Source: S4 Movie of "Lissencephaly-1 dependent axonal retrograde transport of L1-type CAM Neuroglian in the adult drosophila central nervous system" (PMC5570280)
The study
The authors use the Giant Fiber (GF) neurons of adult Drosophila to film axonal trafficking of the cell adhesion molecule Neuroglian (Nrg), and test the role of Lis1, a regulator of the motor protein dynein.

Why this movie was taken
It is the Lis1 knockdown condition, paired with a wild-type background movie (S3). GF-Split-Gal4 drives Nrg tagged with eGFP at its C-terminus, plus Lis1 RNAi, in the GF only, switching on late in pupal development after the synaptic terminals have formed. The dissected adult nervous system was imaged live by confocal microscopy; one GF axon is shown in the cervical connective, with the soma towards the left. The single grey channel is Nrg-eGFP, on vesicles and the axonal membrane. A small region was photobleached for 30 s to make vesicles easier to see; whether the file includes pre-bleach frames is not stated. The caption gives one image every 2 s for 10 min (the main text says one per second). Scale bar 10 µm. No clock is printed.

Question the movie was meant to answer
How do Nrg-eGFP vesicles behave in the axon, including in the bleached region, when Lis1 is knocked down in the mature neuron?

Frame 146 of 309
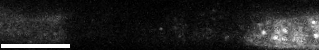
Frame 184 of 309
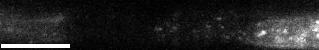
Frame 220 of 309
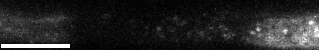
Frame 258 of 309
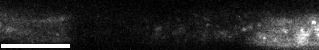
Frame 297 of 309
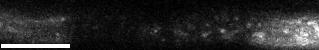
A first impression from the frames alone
Retrograde Neuroglian cargo halts where the axon narrows and where Neuroglian density already stepped before the bleach. Seen: the leading bright vesicle stops here by about frame 124–146, and a punctum stays here to the end. The advancing population of puncta also stops here, leaving the soma-side half of the bleached segment almost empty. In frames 1 and 4 one axon edge dips inward close to this position, and Nrg-eGFP is denser just distal to it. The notes suggested a tether, but did not link the stall to the earlier neck and density step. Inference: a lasting local structure (narrowing, microtubule gap or crossover, mitochondrion or branch point) could act as a partial barrier. When dynein pulls weakly it would filter cargo, and over hours it could build the distal excess of Neuroglian. At least one vesicle passes, so the barrier is leaky.

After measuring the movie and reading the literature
Stalled vesicles show no clear narrowing barrier
In one fly nerve fibre with reduced Lis1, vesicles carrying Neuroglian stalled at about 17 places, only 3 of them in a slight narrowing, and faint vesicles passed it; whether bright vesicles can pass is undecided, because only two were followed into it.

Neuroglian vesicles are drawn from the giant fiber's terminals to the soma by dynein. In this single Lis1-knockdown axon the first reader saw a bright vesicle stop beside a shallow neck and proposed that the neck filters cargo. The tests that would settle this, bleaching the same stretch again or labelling the tracks, cannot be run on this file, and the one for bright vesicles is undecided.

The stall is real. A bright punctum parks at x~161 near frame 131, about 12 µm inside the bleached zone, and a punctum stays within x 155-163 to the end. The axon there is 15-20% narrower in frames 1-4, in one plane.

As a stop for the whole population, the neck fails. Retrograde traces number 11 at x=195, 9 at the neck (x=160), 10 at x=140 and 8 at x=120. Faint vesicles cross well before the bright one, which is therefore not the leader. Long stalls fall at 17 sites, 3 of them in the neck, about what its length predicts; the busiest group lies where the axon is wide. Pauses show no link with width (p=0.64), though 17 sites in one axon make this weak.

Some measurements lean the other way. Two bright vesicles were followed into the neck and neither was seen to leave on the soma side: one parked, the other passed it but vanished near x~146, still inside the neck. Counting only stronger traces gives 8, 7 and 4 at x=160, 140 and 120. Only 1 of 17 stall sites lies beyond x=150, where injected spots show parked vesicles would have been seen. Chance, a focus change (the outline shifts by 4-6 px), or a local trap could each explain this. So a barrier to faint traffic is not seen, and one to bright cargo is neither shown nor excluded.

Wild type (one movie) has 2 long-stall sites and 12-15 crossings throughout, but its edges lie outside the frame, so it cannot test narrowings.

The paper prints this kymograph as Fig 5a and says most vesicles failed to enter or cross the bleached area; Figs 1-4 add nothing on axon width. Sites where some vesicles pause and others pass are known in C. elegans. The multi-site stalling matches the published phenotype. Its cause in this axon, and any role of the neck, are untested.

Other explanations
(a) Neck as partial barrier to bright cargo: about 12%. For: 0 of 2 bright vesicles clear it; strict counts 8, 7, 4 at x=160, 140, 120; few stalls beyond. Against: 3 of 17 sites is what its length predicts; busiest group is in a wide part; an axon about 5 µm across would hardly block a vesicle near the optical limit sterically (inference).
(b) Local trap unrelated to width (microtubule end, actin, organelle): about 25%, can coexist with the main explanation. For: several spots dwell at x 155-163, and traces converge there from the soma side after frame 280. Against: the spot wanders 1.1 µm, one trace leaves distally at frames ~236-265, faint ones pass. No label to test it.
(c) Focus or tilt: about 15% as a cause of the empty soma-side half or of the second bright vesicle vanishing at x~146. For: outline shifts 4-6 px, late signal at x 150-160 is a narrow y band, abrupt loss within 3 frames. Against: puncta are detected to x=85 throughout.
(d) Barrier building the distal Nrg excess over hours: about 3%; untested, the 'step' is a patch in four frames.
These overlap, so they need not sum to one.

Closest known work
PMC5570280 (opened; source, nearest): same axon, same stalls; does not map pause positions. 
PMC6640005 (opened): same lab and neuron; APPL loss raises stationary Nrg vesicles and lowers retrograde flux; no stall-versus-width analysis in passages read. 
PMC7873188 (opened): C. elegans vesicles both pause and traverse at fixed positions taken as microtubule ends; it requires at least 5 pauses and 10 traversals per site, more than available here. 
PMC6823667 (opened review): stationary cargo and actin-rich regions stall cargo (cites Sood 2018 and Che 2016, not opened). 
PMC6245579 (opened review): small-calibre axons oppose transport and LIS1 inhibition stalls large cargo (cites Yi 2011, not opened); small axons, not local necks in large ones. 
PMC7105375, PMC5660205 (not opened): axon diameter control. 
Left as new: only the position map in one axon, which shows no width link.

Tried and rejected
Barrier by crossing counts: no drop at x=160 at four thresholds except 1.1 (5 at x=180, 4 at 160, 6 at 140), but a fall from x=140 to x=120 at 0.9 and 1.1. Counts depend on brightness: injected moving spots at 0.35 brightness are found 33-58% at x 200-160 and 100% at x 120-95, so faint loss along the axon can be hidden. Pause against width and density: no link, low power. Exponential fall of recovery: poor fit, peaks at x~155 and ~203. Drift: small in x, clear in y. Repeated frames: none. My spot-follower in a check jumped to the passing vesicle near frame 200 and onto weak signal until about 280, so its later positions are not used. My earlier statement that wild type lacks a neck is withdrawn: width is not measurable there.

